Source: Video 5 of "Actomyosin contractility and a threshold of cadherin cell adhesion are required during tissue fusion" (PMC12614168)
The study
The authors culture the dissected midface of mouse embryos and film the region where two facial swellings, the medial and lateral nasal processes, meet to form the upper lip. They test what actomyosin contractility and cell-cell adhesion do in this process.

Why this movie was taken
It is the drug-treated half of a pair; a separate movie shows the DMSO control. The explant is from a wild-type embryo with 9 tail somites (about E10.5), embedded in agarose with 20 µM blebbistatin, a myosin II inhibitor, from 1 h before imaging and throughout. The single grey-cyan channel is SiR-Actin, a live dye for F-actin. Confocal stacks are rendered in 3D; the paper states 10- or 20-min intervals. The printed clock (h:mm:ss) runs from 0:00:00 to 10:00:26. Display thresholds were adjusted over time because the dye signal rises, so overall brightness is not directly comparable between frames. Scale bar 50 µm. The nasal processes are not labelled in the frames.

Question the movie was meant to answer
With myosin II inhibited, how do F-actin distribution and the spacing of the two nasal processes behave over time?

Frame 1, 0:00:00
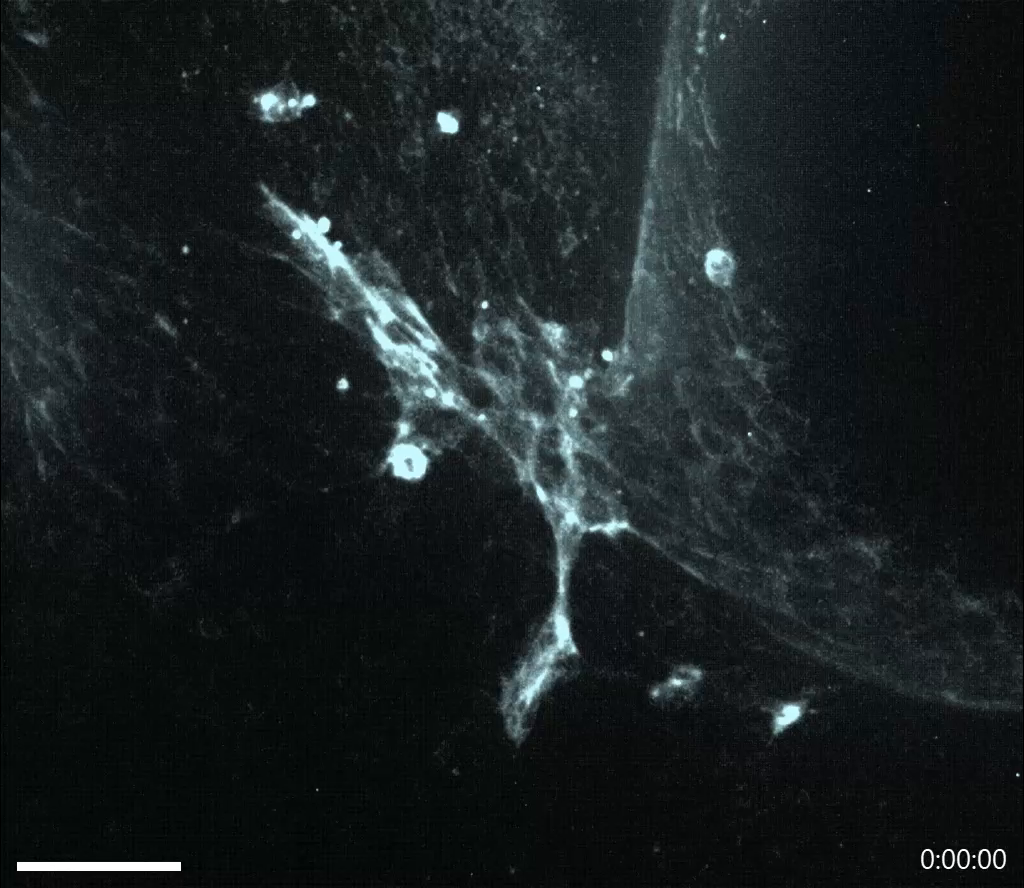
The upper lip forms when the medial and lateral nasal processes, mesenchymal swellings covered by a thin epithelium, meet and join. In facial fusion generally, surface cells extend protrusions, adhere through cadherin junctions and form a shared seam that is later removed so the mesenchyme becomes continuous. Myosin II pulling on F-actin anchored at those junctions could draw the surfaces together. Blebbistatin holds myosin II in a state that binds actin weakly, so it should remove that pull while leaving actin able to polymerise. The test is whether the processes can still approach and keep their cells connected.

After an hour in the drug, F-actin is still assembled and unevenly distributed. The strongest SiR-Actin signal follows a band of elongated cells, with cables along its length, that leads into a mesh of cell outlines where the tissue surfaces converge, probably the contact region. Much weaker signal covers the flanking tissue, whose smooth margins are probably those of the processes. From the mesh, a thin actin-rich stalk about 30 µm long tethers an elongated cell or small cluster, so some attachments persist under stretched geometry. Scattered rounded, actin-rich bodies may be detached or dying cells. Without a pre-drug frame, none of these features can yet be attributed to blebbistatin.

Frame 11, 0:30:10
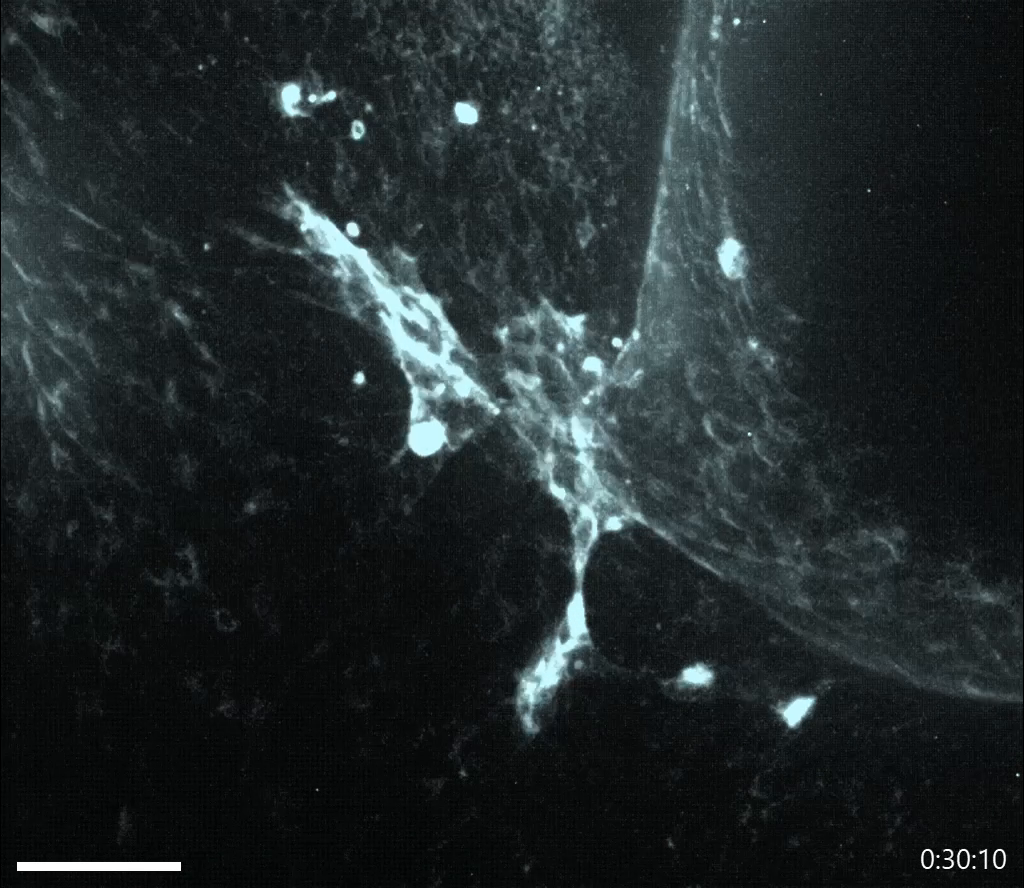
With myosin II inhibited, the cells at the contact region keep remodelling locally, but the processes do not clearly close. Most of the field shifts together, and the margins' relative displacement is at most a few micrometres, too little to separate from drift or tilt.

The local changes are slow and gradual. The short actin-rich bridge beside the stalk base shrinks to a spot against the neighbouring margin. The upper stalk opens into two strands around a small gap, while the tethered cell stays attached. The rounded body beside the elongated band moves a few micrometres closer to it, and the mesh's free edge develops sharper, pointed projections. Actin polymerisation and adhesion turnover could drive such changes without much myosin pull, though residual contractility or passive recoil could also shorten the bridge.

The band and mesh remain linked through a narrow neck. The stronger SiR-Actin signal need not mean more F-actin, because dye loading and display scaling also change.

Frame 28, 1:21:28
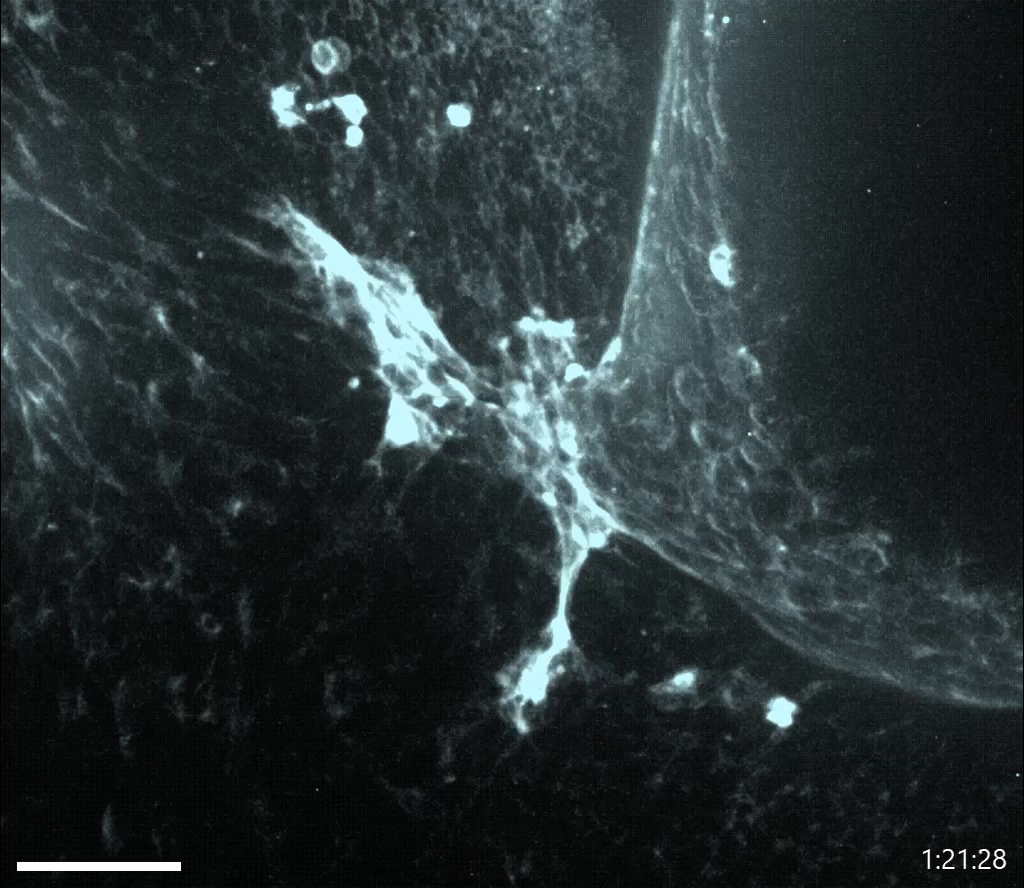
The cells at the contact region keep rearranging without full myosin II activity, but the gap between the processes barely changes. The right-hand margin, probably one process, gains at most about 3 µm on the opposite tissue beyond the field's shared shift, again too little to call closure.

The rounded cell beside the elongated band draws several micrometres nearer and becomes angular, with fine projections anchoring it. It is thus probably alive and adhering, weakening my detached-or-dying reading for this one. The stalk stays forked at its top: by 1:00 diffuse actin fills part of the space between its strands, the left one thins to a beaded thread still reaching the mesh, and the thicker right one merges with the actin spot on the margin. Load may be passing to the better-anchored strand. The tethered cell shortens and roughens but holds, so the attachment survives. The mesh's pointed edge becomes a blunter, actin-dense rim, and fine strands still cross the narrow neck. Actin polymerisation and adhesion turnover probably suffice for these changes, though residual myosin activity cannot be excluded.

A hollow, actin-rimmed round cell appears late among the distant scattered bodies; it could be rounding for division, blebbing or being shed.

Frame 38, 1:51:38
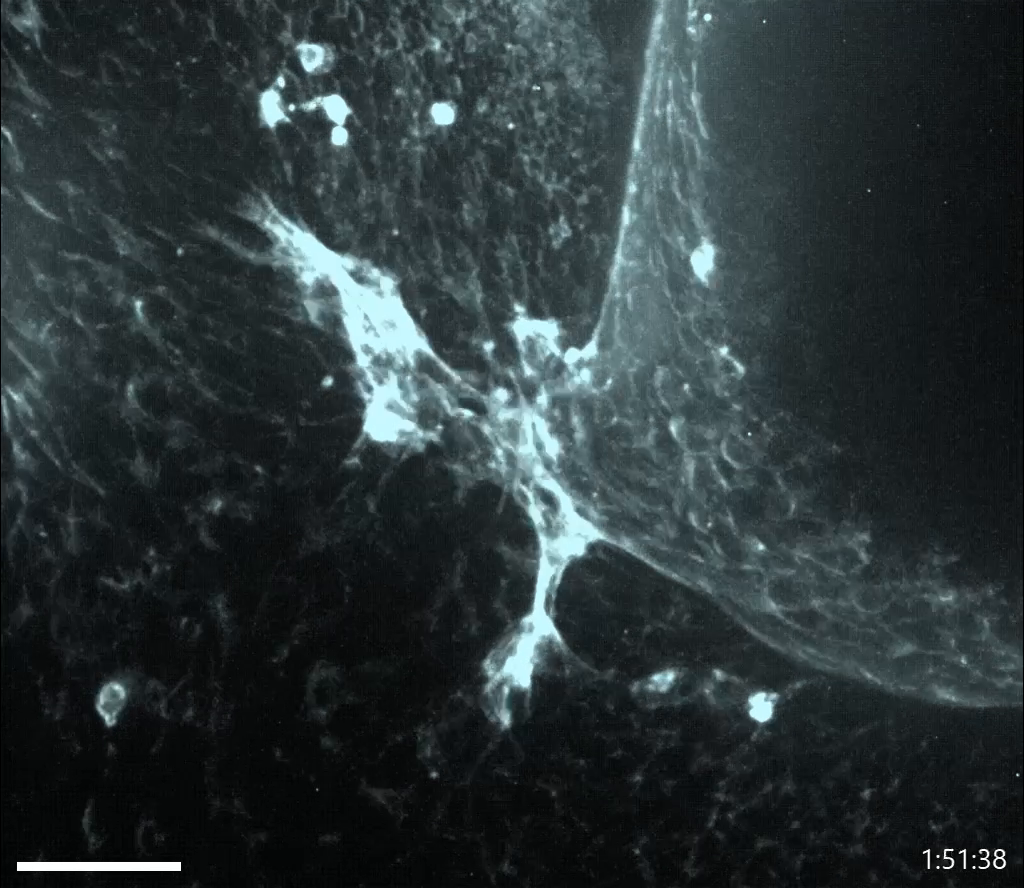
Without normal myosin II activity, the cells at the contact region keep rebuilding their actin links. The dark gap beside the stalk loses about 3 µm of its roughly 42 µm height, but mainly because the stalk's base spreads over its upper end. The right-hand margin otherwise moves almost entirely with the surrounding tissue, so no approach of the processes can be claimed.

The connections loosen in one place while holding in another. By 1:30 a small hole a few micrometres wide opens in the neck between the elongated band and the mesh, leaving thin strands around it. These cells are probably losing contact locally, although protrusive remodelling or cells shifting in depth could also open it. Meanwhile the stalk shortens slightly and thickens, its base spreads along the margin, and fine strands fan from the tethered cell. Actin assembly and adhesion turnover could do this, with residual contraction or recoil contributing.

Away from the contact, an actin-rimmed cell emerges by 1:30 as an irregular outline and rounds up by 1:51. The earlier hollow cell becomes more compact, with no daughters visible, so division remains unproven for either.

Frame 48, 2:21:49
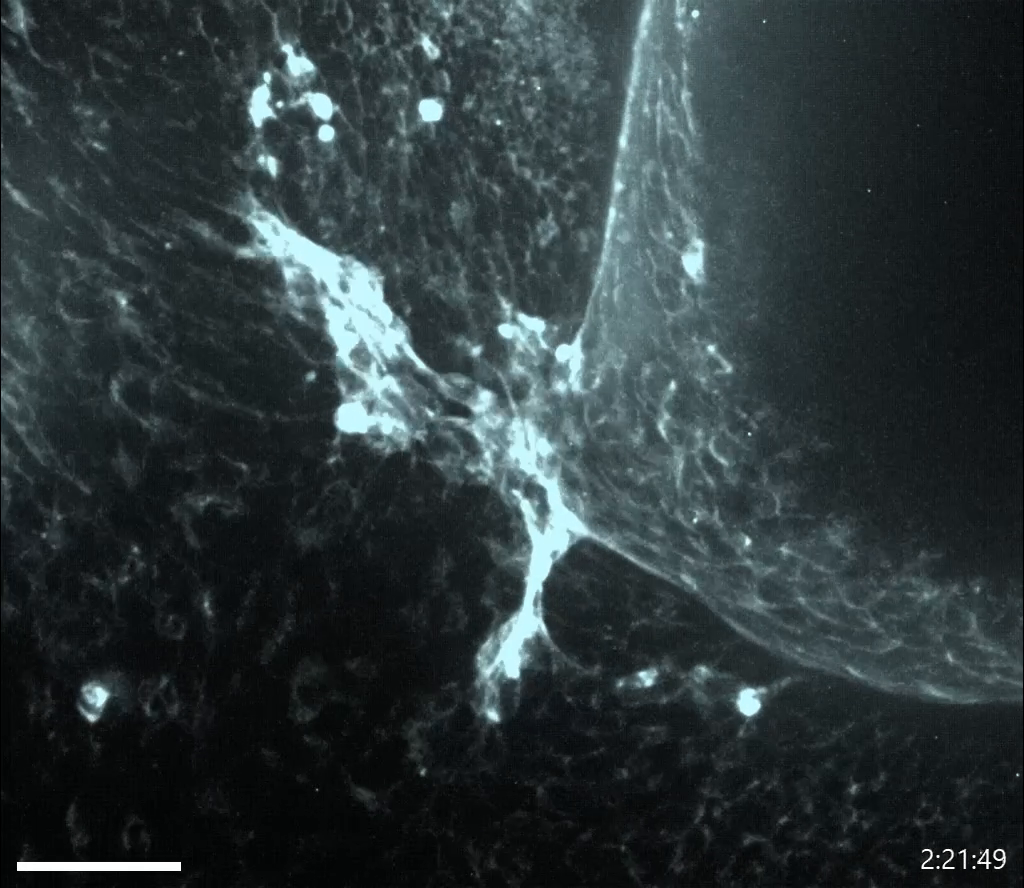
With myosin II inhibited, the cells at the contact region keep exchanging actin links, but the nasal processes still show no measurable approach: the right-hand margin gains at most about 2 µm beyond the field's drift.

The neck hole lengthens gradually to roughly 10 µm, yet strands above and below it still join the elongated band to the mesh, which supports local loosening rather than complete separation. At the stalk's upper loop, one strand loses its clear connection to the mesh around 2:06 and ends in a free tip, while the other stays and the stalk thickens. Junction turnover and actin reassembly probably shift the attachment onto fewer, thicker strands, although a strand moving in depth could look similar.

By 2:00–2:06, an irregular cell at the band's lower edge rounds into a compact body, probably the one that earlier became angular. Weakened adhesion, mitotic rounding or early death could explain this; no daughters appear. The mesh's upper rim also breaks into small actin-rich knobs, perhaps retracting protrusions or blebs.

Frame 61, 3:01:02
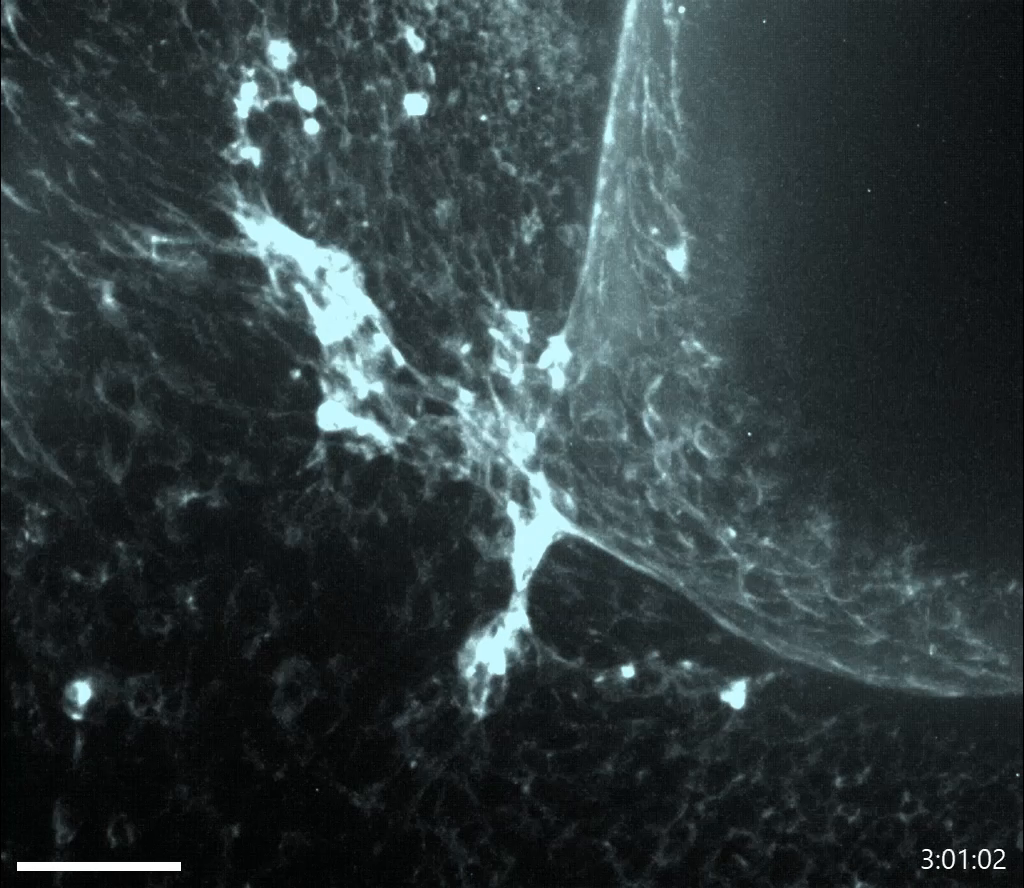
With myosin II inhibited, cells at the contact region can remake as well as lose actin links, yet the nasal processes still show no measurable approach: the right-hand margin moves with the surrounding tissue.

By 2:43 the strand that had ended freely at the stalk's upper loop appears to reach the mesh again, enclosing a small gap. This supports reversible attachment over my earlier idea of a lasting shift onto fewer strands, although the link looks weak again by 3:01. The stalk's base broadens against the margin while its far end narrows to a waist and the tethered cell becomes more compact. Actin may be redistributing toward the better-anchored end, or the cell may be passively recoiling.

The compact cell at the band's lower edge spreads along it and keeps fine projections beneath, which argues against early death and shows no division. The neck hole shortens and thin strands persist, so loosening there has not progressed to separation. Local actin turnover thus continues without tissue-scale closure.

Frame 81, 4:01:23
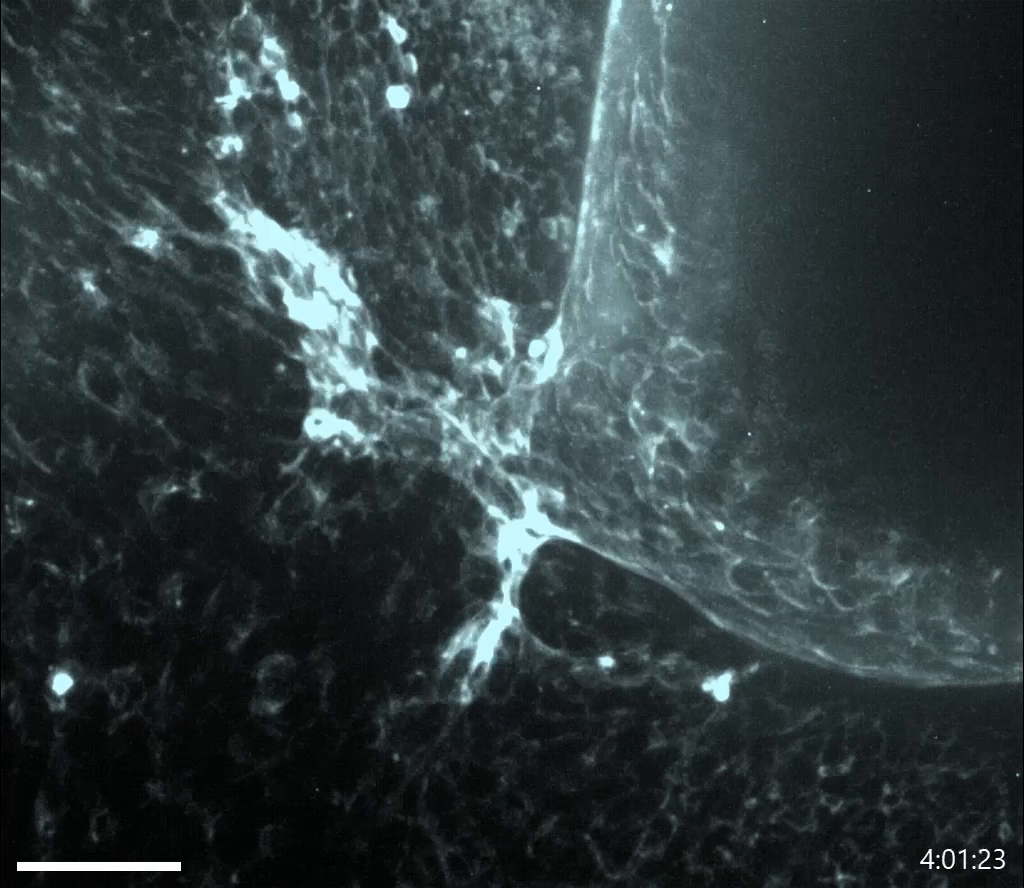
With myosin II inhibited, the cells at the contact region broaden their links, and the stalk's base grows along the right-hand margin. That trims about 4 µm from the gap right beside the stalk, to roughly 34 µm. Some 30 µm along the margin the gap stays close to 22 µm, so attached cells are spreading while the processes still do not measurably approach. The margin and the distant bodies shift together by about 5 µm.

Between about 3:22 and 3:31 the mesh's densest actin patch gives way to a faint sheet and fine strands reaching the notch in the right-hand margin. Long strands now run from the neck toward the stalk base, and the neck hole is no longer distinct. Cells are probably spreading and re-adhering through Arp2/3- or formin-driven actin assembly, though tissue moving in depth could also expose such a sheet.

The stalk's waist fills in by 3:22, then its tethered cell frays into tapering strands, against my idea of simple recoil into a compact cell. A round body appears at the notch, and the cell at the band's lower edge becomes a ring; blebbing, vacuolation or rounding are possible, and no daughters appear. The first faint round outlines also emerge in the tissue between the band and the upper margin.

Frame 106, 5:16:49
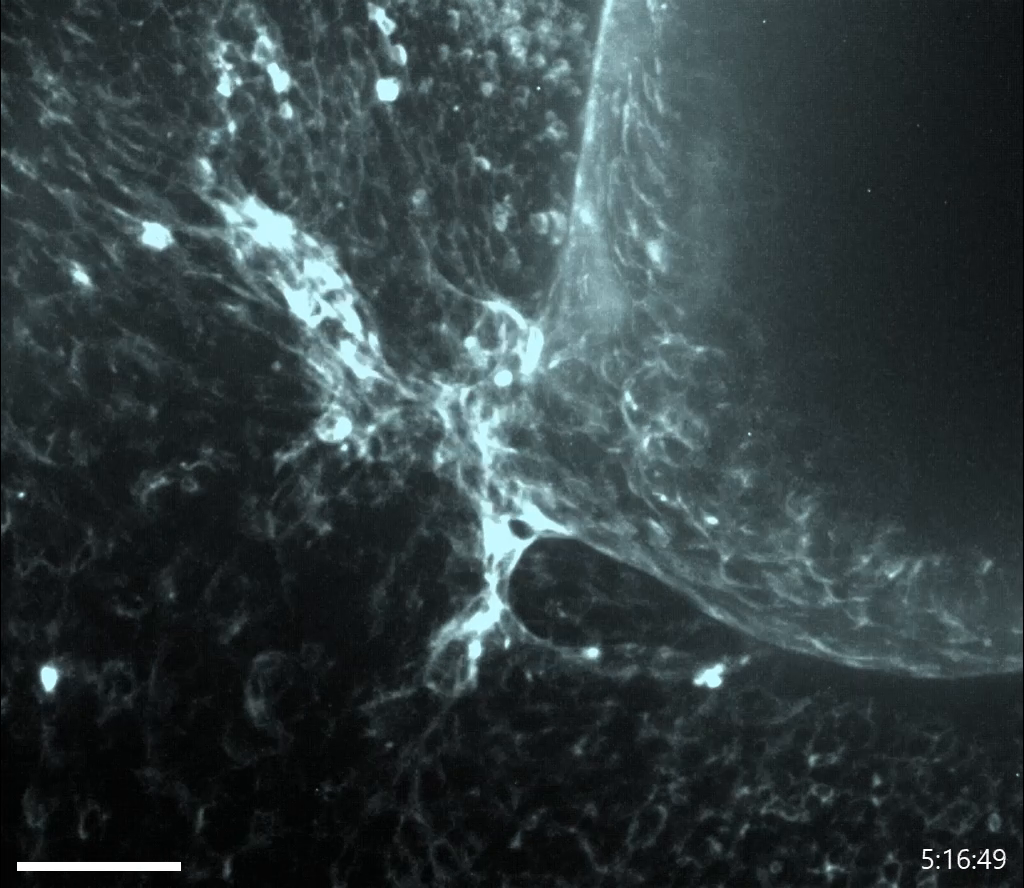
With myosin II inhibited, cells at the contact region gather loose actin links into longer, straighter strands, yet the processes still show no measurable approach: the gap beside the stalk holds at about 33 µm.

The faint sheet noted earlier gives way by 5:04 to a denser strand along the mesh's free edge, running from the neck to the stalk base. The ring-shaped cell moves about 6 µm toward the neck, becoming rounder without visible division. Actin bundling and adhesion turnover probably drive this; the straightening suggests some tension, perhaps from residual myosin or tissue growth.

A hole opens in the stalk base by 4:13 and widens to about 6 µm, while both rims hold. The tethered cell's frayed strands join into a loop, so the fraying was not detachment. At the notch, the round body leaves its actin crescent and moves about 12 µm toward the mesh, more consistent with a whole small cell or shed fragment than an attached bleb. A thin strand now arches from there to the opposite tissue.

Meanwhile, in the tissue between the band and the upper right-hand margin, the few faint round outlines become a field of distinct actin-rimmed bodies, clear by 4:31 and brighter by 5:10. These cells may be rounding for division, failing to complete it, dying or being shed; nothing here reports which.

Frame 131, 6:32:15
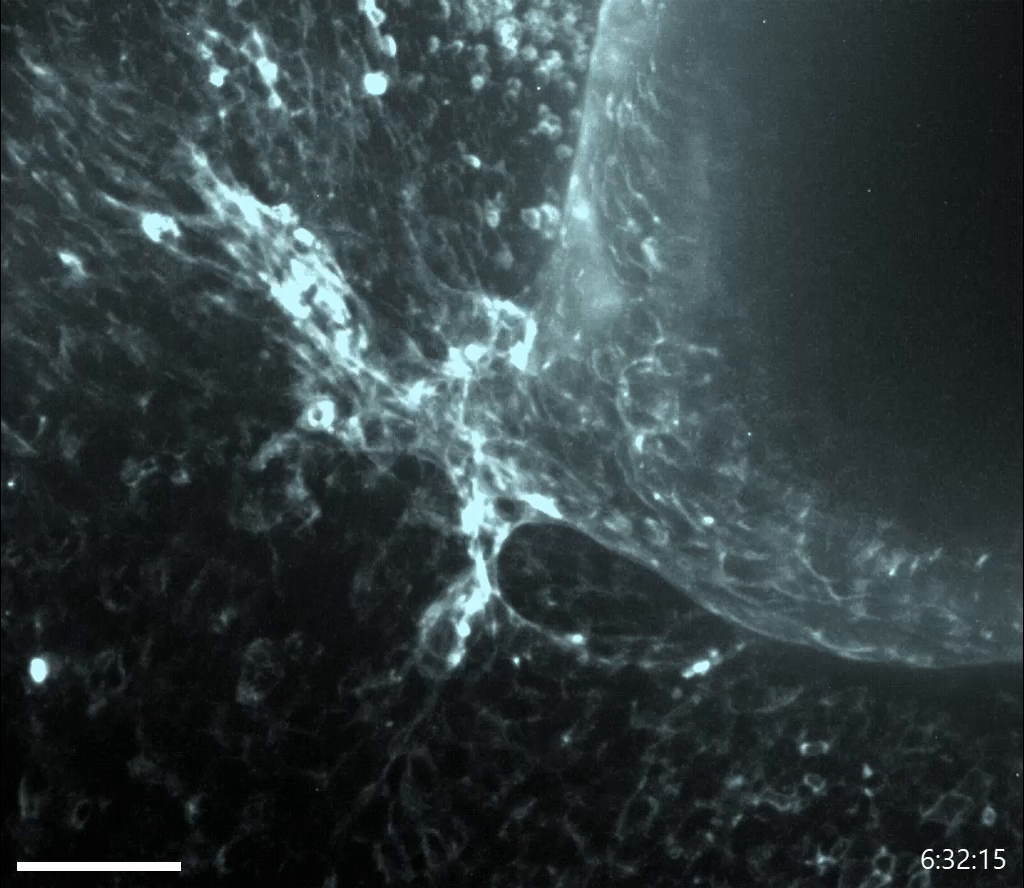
With myosin II inhibited, cells at the contact region redistribute F-actin from one long strand into local patches, and the processes still do not measurably approach. Beyond the shared drift the margins keep their spacing, and the dark gap beside the stalk stays open.

The strand along the mesh's free edge thickens until about 5:41, then breaks into thinner, beaded segments by 6:32. Meanwhile, the stalk base and tethered cell move together about 4 µm toward the notch. A shortening span whose main cable fragments fits slackening and filament turnover better than a stable contractile cable, so the tension I inferred earlier was probably weak or temporary.

At the notch, the round body loses its separate outline by 5:41 among actin-rich patches, which then extend toward a denser neck. It may have spread, been engulfed or moved in depth. The stalk-base hole becomes angular and less sharply bounded, but its thinning lower rim holds. The ring-shaped cell remains hollow and undivided.

